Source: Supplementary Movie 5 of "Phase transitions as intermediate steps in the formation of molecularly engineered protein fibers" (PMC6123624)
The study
The authors make recombinant proteins with a repetitive spider silk middle block and a folded domain at each end, concentrate them in water, and study the protein-dense droplets (coacervates, which they call LLC) that form and how these relate to fibre making. No living cells are filmed.

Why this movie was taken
It belongs to a micro-rheology test on single droplets. The protein is CBM-eADF3-CBM: a silk block (eADF3) with a cellulose-binding module (CBM) at each end. Red fluorescent superparamagnetic particles (Fe3O4 in polystyrene, 4.5 µm diameter) were entrapped in droplets, and an electromagnetic needle was placed close by to apply a magnetic field gradient. The movie uses normal light and fluorescence illumination; red reports the particles, not the protein. Printed ON or OFF shows the state of the magnet current. The movie opens with a title card. Frame interval and scale are not stated; no needle or droplet label is visible in the frames supplied.

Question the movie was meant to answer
What does a particle inside a droplet do when the magnet current is on or off, and along what path and how fast does any movement occur?

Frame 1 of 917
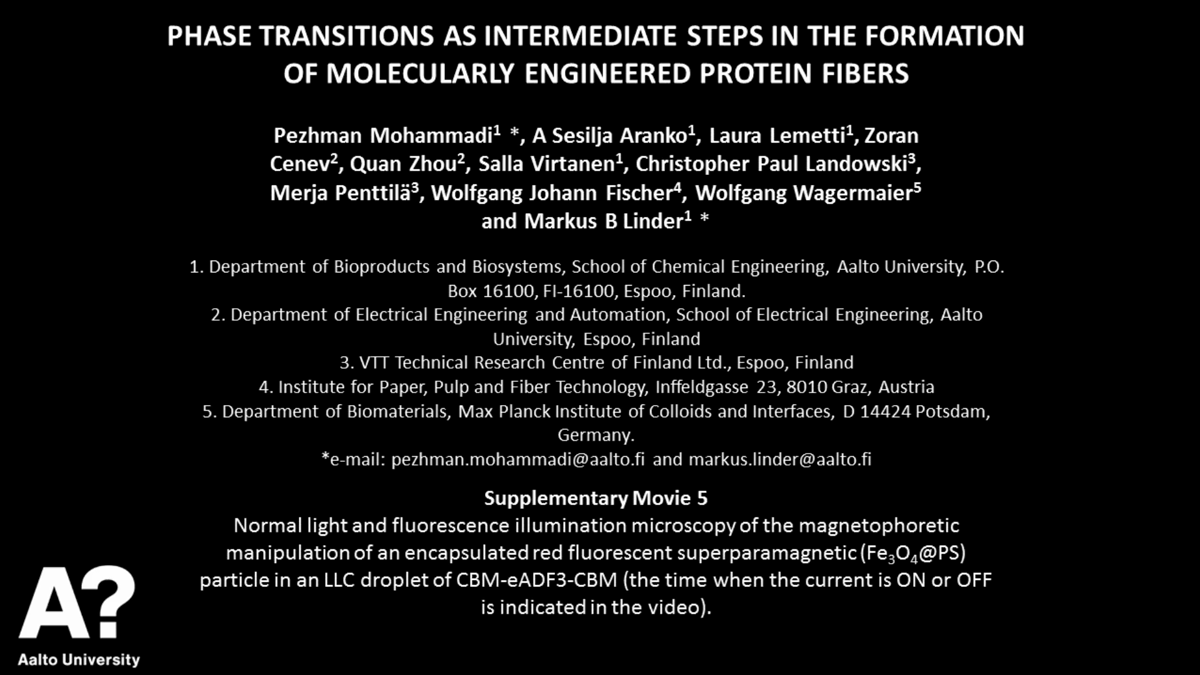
The system is a protein condensate with no cells: CBM-eADF3-CBM molecules that separate from water into dense droplets. Each molecule carries a long, flexible, repetitive block derived from a spider dragline silk protein, with a folded cellulose-binding module at either end. In related silk-like proteins, many weak, reversible contacts between chains hold such a phase together while leaving the molecules mobile; here the end domains probably add to those contacts. Spiders also store silk protein as a concentrated, flowing dope before drawing it into fibre, so how freely the droplet interior flows bears on how it could become a fibre.

The probe is a 4.5 µm superparamagnetic particle entrapped in the droplet. A field gradient pulls on it, and because it keeps almost no magnetization without a field, the pull should end with the current. A viscous interior would let it creep steadily and then stop where it is; an elastic network would stretch and draw it back; a gel could hold it fast. The droplet boundary may also confine it by interfacial tension.

Only the title card, which names the particle, protein and current labels, is on screen, so the state of the droplet, particle and magnet is still unknown.

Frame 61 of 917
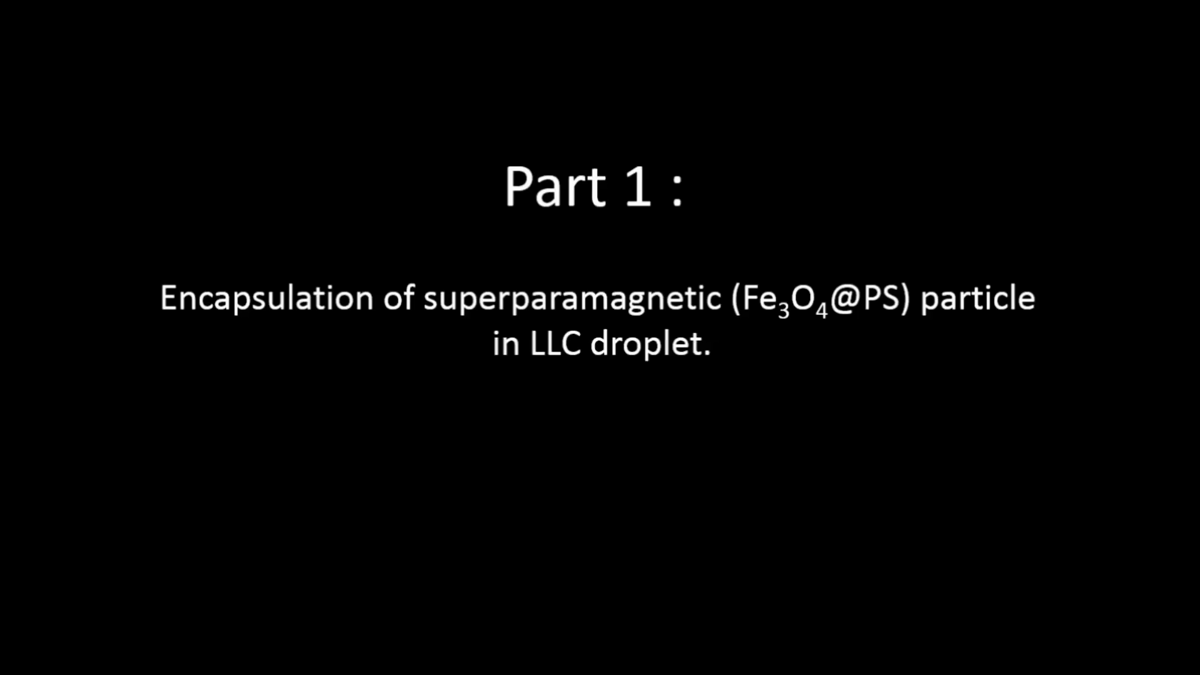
No droplet or particle has been shown yet; a second card only announces that Part 1 concerns encapsulation of the superparamagnetic particle in a droplet, so nothing about the protein's behaviour can be read so far.

Encapsulation matters because the test reports on the protein phase only if the particle sits fully inside it. A particle is taken up when its surface is wetted better by the dense protein phase than by the dilute solution around it; if the two are closely matched it lodges at the interface instead, where interfacial tension would dominate its motion. Polystyrene often adsorbs protein, so a coat of CBM-eADF3-CBM probably helps the condensate wet the particle, though the particle could also be trapped simply because droplets form or fuse around it. The coming frames should show whether the particle lies within the droplet or at its edge.

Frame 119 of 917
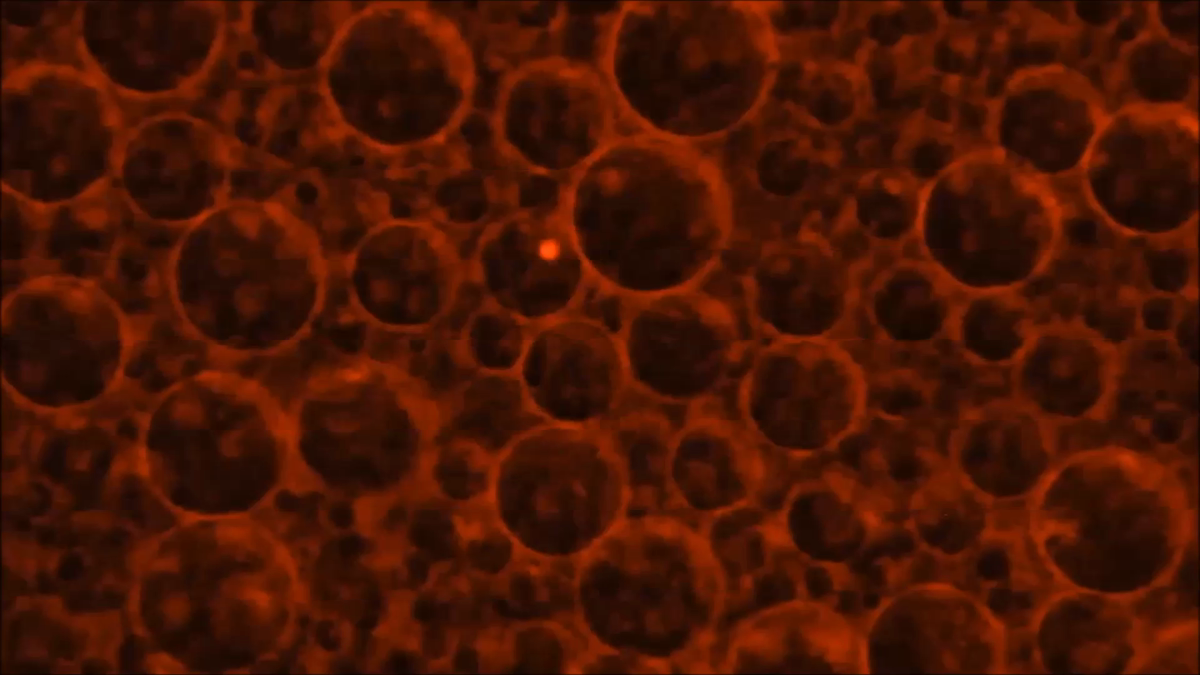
The protein has separated into a crowded population of droplets of many sizes, and one superparamagnetic particle appears to be inside a mid-sized one. Nearly all the larger droplets have round outlines, as expected when interfacial tension shapes a phase that could flow, although a droplet that later gelled could keep the same shape. Neighbours press close yet keep separate boundaries; one frame cannot say whether they are fusing slowly or resisting fusion.

The particle lies about halfway between the droplet's centre and its rim, toward a larger neighbour. This favours true encapsulation over lodging at the side edge, but in this flat view it could still sit on the upper or lower surface. If its bright spot is close to the true 4.5 µm, the host droplet is roughly 20 µm across, leaving room to move. Bright rims probably come from transmitted light, since the protein is unlabelled. No current label is shown, so the position says nothing yet about magnetic pull.

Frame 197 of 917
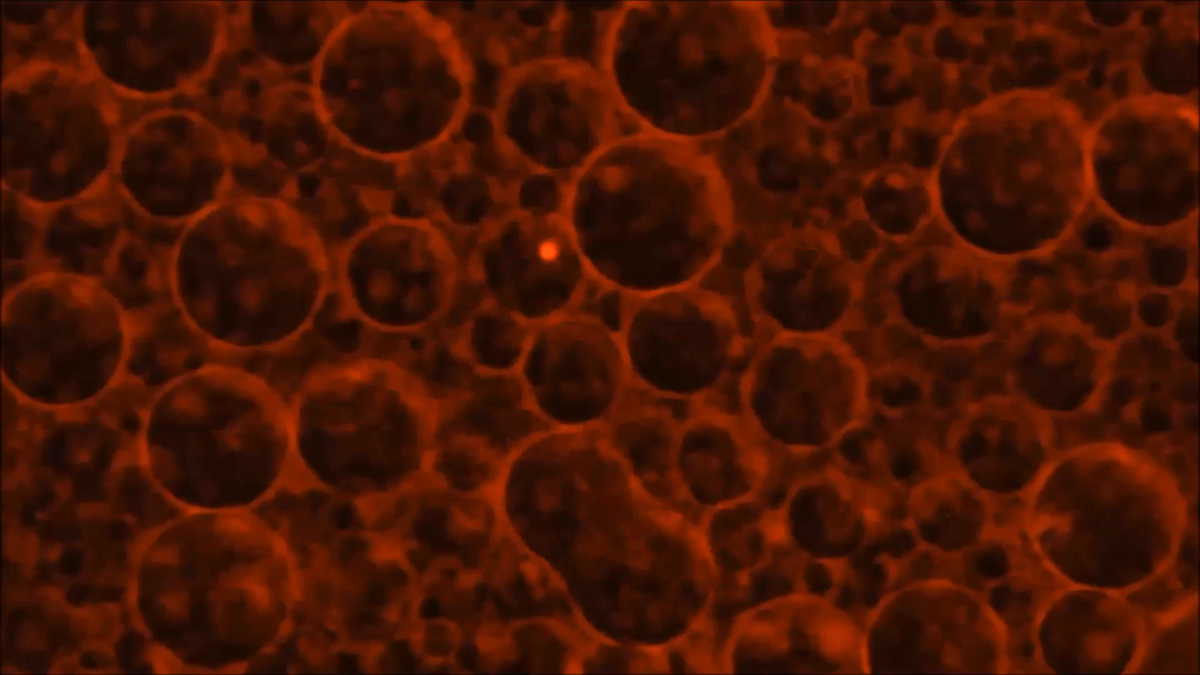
The protein droplets are coalescing, so at least those that merge are liquid throughout. A large droplet and its smaller neighbour sat against each other with separate boundaries for about half the interval, then opened into one body that was already a broad oval by the next view and is nearly round now. Two smaller droplets below them have just become a single oval, and a pair near the lower centre is caught as a peanut shape with a wide neck.

This largely settles the earlier question of slow fusion versus resistance: the wait probably lies in draining the thin dilute layer between droplets, perhaps slowed by surface protein. Once chains bridge it, interfacial tension drives rapid flow toward a sphere, with no sign of an elastic network holding the old shape.

The particle's host has not fused, and the particle stays essentially in place. With no current label shown, this says little about resistance inside the host.

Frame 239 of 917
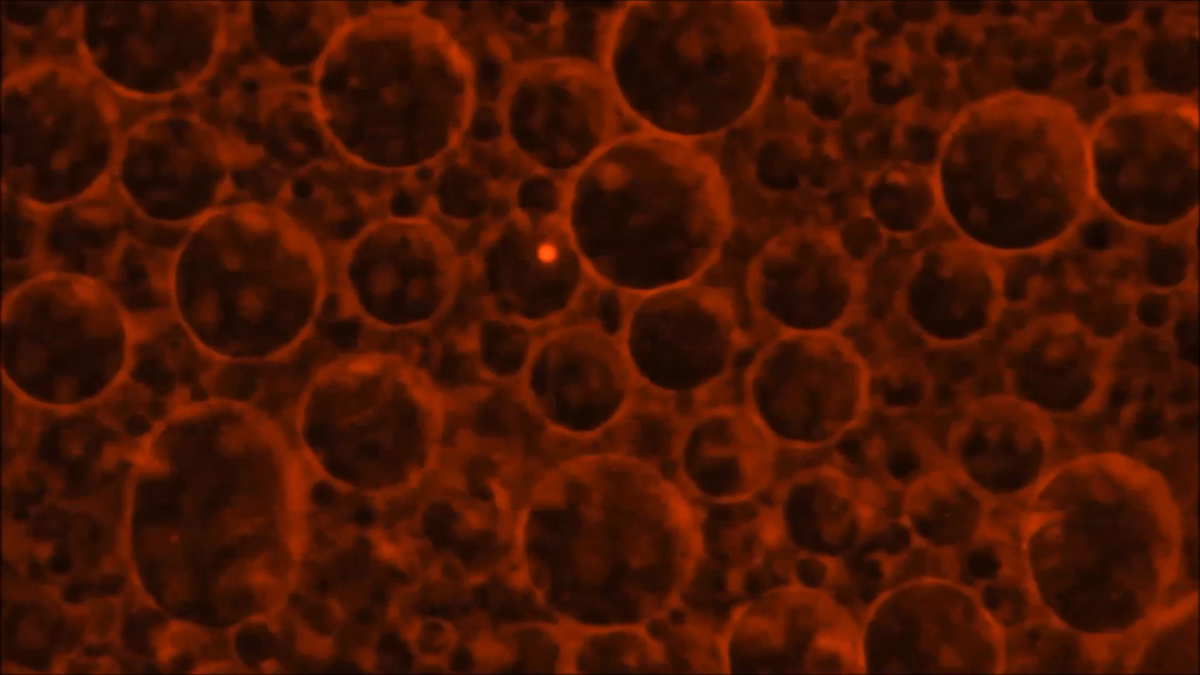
The droplets keep coarsening by coalescence, and their shape recovery again looks like that of a liquid. The peanut-shaped pair rounds up steadily, without stalling or springing back, and is nearly a sphere by mid-interval. Two further pairs, at the lower left and lower right, rest in contact for the first half, then open broad necks and shorten into ovals. The long wait followed by quick merging supports film drainage as the slow step.

Once joined, interfacial tension pulls the surface inward while the viscosity of the protein phase, and of the fluid around it, sets the pace. The larger left pair remains more elongated than the right one, as expected if recovery time grows with size, though the right pair was also less equal at the start. As the left pair contracts, the droplet above shifts toward the vacated space, probably carried by displaced dilute fluid.

The particle and its host stay put and unfused, still with no current label.

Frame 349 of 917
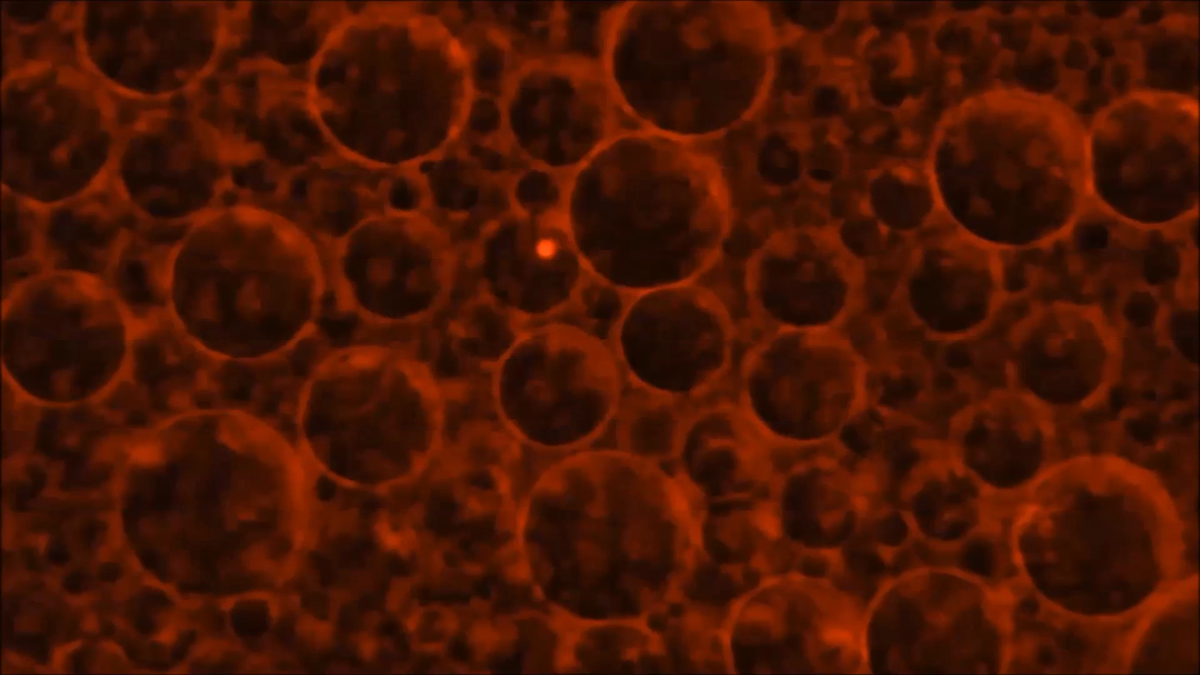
The droplets finish the shape recovery that began in the last interval. The left oval and the merged droplet at lower right are close to round by about a third of the way through and then hold that shape, with no rebound or permanent elongation, as expected when interfacial tension pulls on a liquid rather than a network.

A droplet just below the particle's host also coalesces early. Its rim opens into a faint, out-of-focus neighbour beside it, while the small sharp droplet on that side stays separate; the product is egg-shaped for a short time, shifts toward the absorbed partner and is soon round again. It ends almost a quarter wider, which for spheres means nearly twice the volume. The partner was therefore probably almost as large, with most of its body above or below the focal plane, so coarsening also runs through the depth of the sample.

Afterward the larger droplets stay nearly unchanged. Several, including the pair at upper right, remain in contact without merging, so film rupture still limits coarsening.

The particle keeps its place within its host, both drifting only slightly with their neighbours. A fusion close by did not displace it, but without a current label this cannot yet measure the interior's viscosity.

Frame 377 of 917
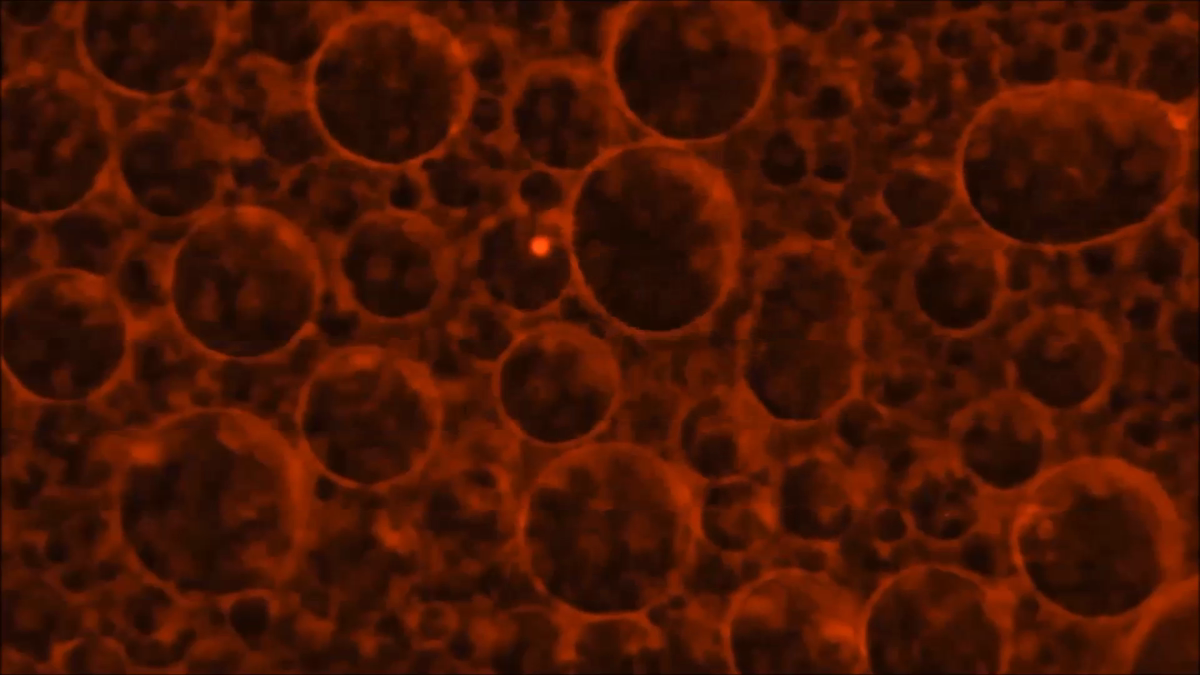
Three more pairs of droplets coalesce, showing that long contact only delays merging. The particle's large neighbour fuses with the droplet beneath it first. The upper-right pair, which had rested against each other unmerged, follows soon after, and a smaller pair to the right joins late in the interval. In each, the dilute film probably thinned until it broke. The first fusion's flow might have pressed nearby droplets together, but this timing could also be chance.

After each rupture, the notch at the neck fills quickly and the oval then shortens more slowly, as expected when interfacial tension drives viscous protein and weakens as curvature evens out. The central droplet is already nearly round, while the larger, more evenly matched upper-right pair remains oblong. The central product settles near the pair's combined centre of volume, so neither partner seems stuck to the chamber.

The particle's host remains unfused and shifts slightly away from its rearranging neighbour, carrying the particle with it. With no current label, this is probably displacement by surrounding fluid rather than magnetic pull.

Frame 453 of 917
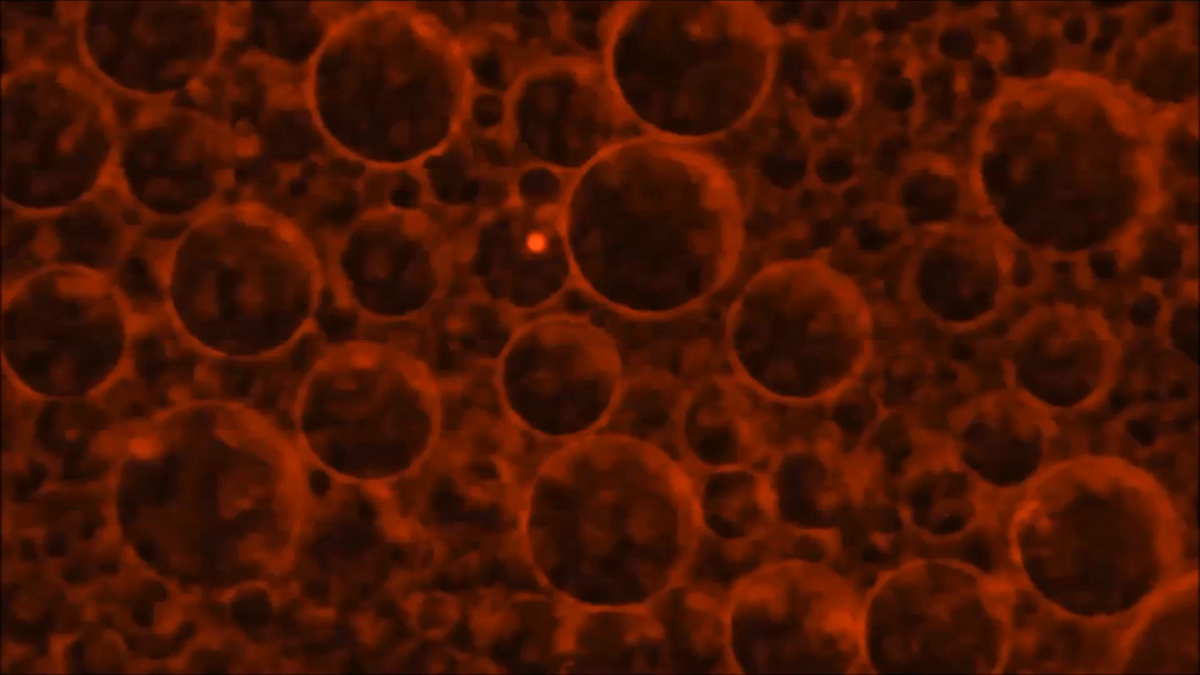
The merged droplets relax to spheres, adding a size test to the case for a liquid interior. The smaller pair at centre-right fused last, yet it is nearly round by about a third of the way through the interval. The larger upper-right droplet started earlier and gets there only around mid-interval. For capillary relaxation, recovery time should grow with droplet size and with viscosity relative to interfacial tension, so this order fits droplets of similar material, although their starting shapes also differed.

The upper-right droplet shortens along its long axis as it widens across it, slowing as it nears a circle, and then keeps that shape without rebound. Any elastic bonds between silk chains have therefore probably rearranged within this time.

No further fusion of large droplets is evident in the second half, and the central droplet still rests against its upper neighbour, so film rupture again limits coarsening. The particle and its unfused host drift together only slightly; with no current label, the particle still does not probe the interior.

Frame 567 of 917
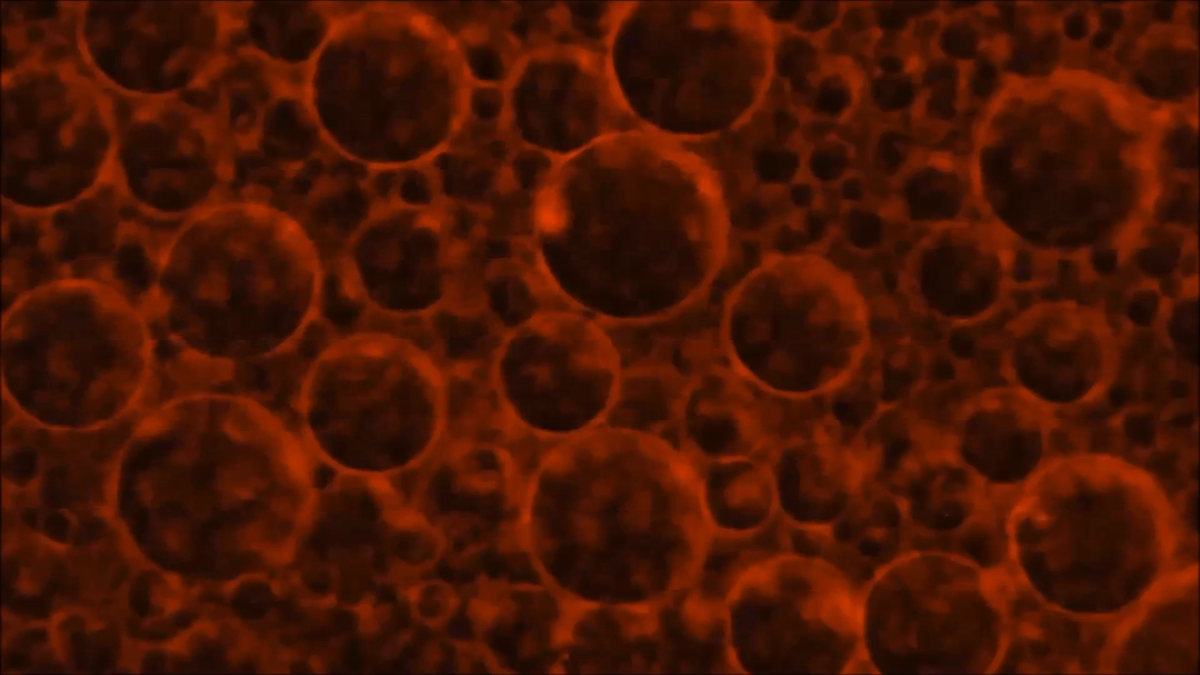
The particle's host finally coalesces with its large neighbour, so the droplet holding the probe is liquid too. The two stay separate for just under half the interval; then a broad neck opens, the smaller body empties into the larger, and the product is nearly round soon afterward. The small partner added little excess surface, which probably helps explain why rounding is faster than in the evenly matched pairs.

As interfacial tension draws in the host's outer boundary, the particle moves only a little over its own apparent width, mostly sideways rather than toward the merged droplet's centre, and the incoming rim ends beside it. It was therefore retained through fusion without being mixed into the middle. Its signal also spreads and dims, so flow probably carried it out of focus; whether it lies just inside the rim or is held at the interface is unclear. With no current label, coalescence explains this motion without magnetic pull.

Other droplets merge with partners that are hardly in focus. Before the host fuses, one at the far left opens into a faint neighbour below it, passes through a pear shape and rounds up larger. Late in the interval another on the left loses part of its rim and bulges toward a faint body, probably the start of a further fusion.

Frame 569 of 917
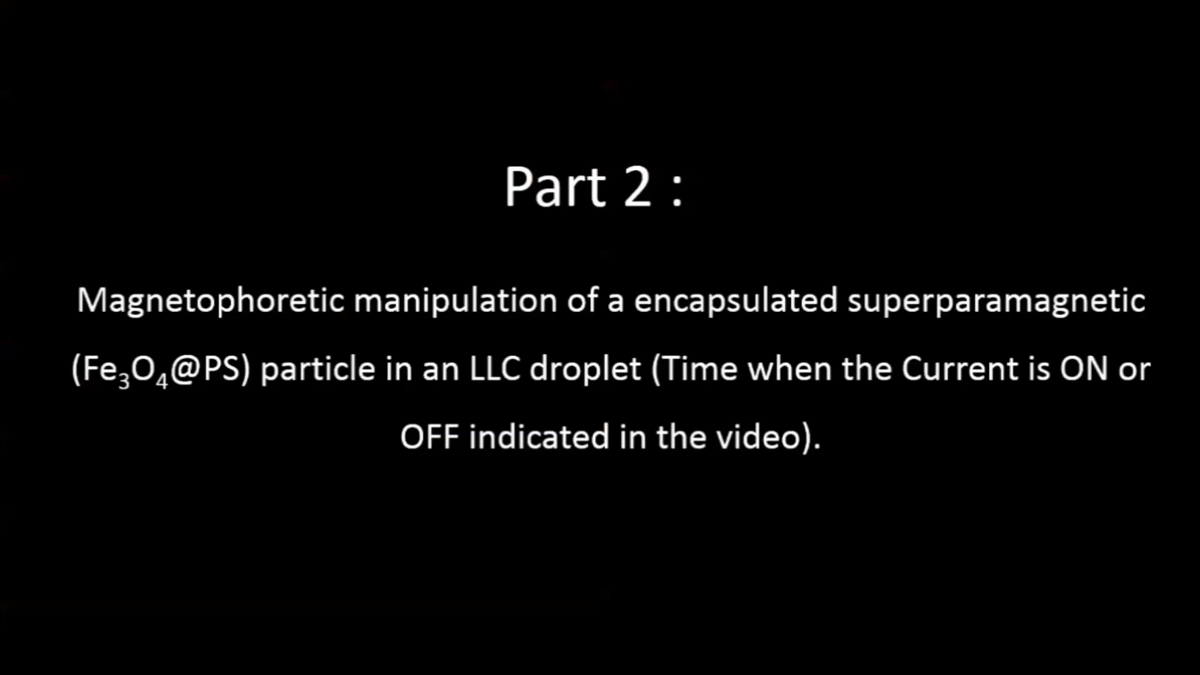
The protein is out of view here, because a card closes Part 1 and announces magnetic manipulation of a particle encapsulated in a droplet, with the current state marked. Since the card reserves the magnet for this part, the motions in Part 1 were probably all driven by coalescence and drift, as the earlier notes inferred. Whether the same droplet and particle will be used is not stated.

Coalescence showed that whole droplets flow under interfacial tension, but its pace mixes that tension with the viscosity of both phases. A pulled particle instead strains the silk chains right around it. In a simple liquid its speed would be set by magnetic force against viscous drag. Because the field gradient steepens toward the needle, speeding up need not mean the protein is thinning, and slowing near the rim could reflect the boundary rather than stiffer protein.

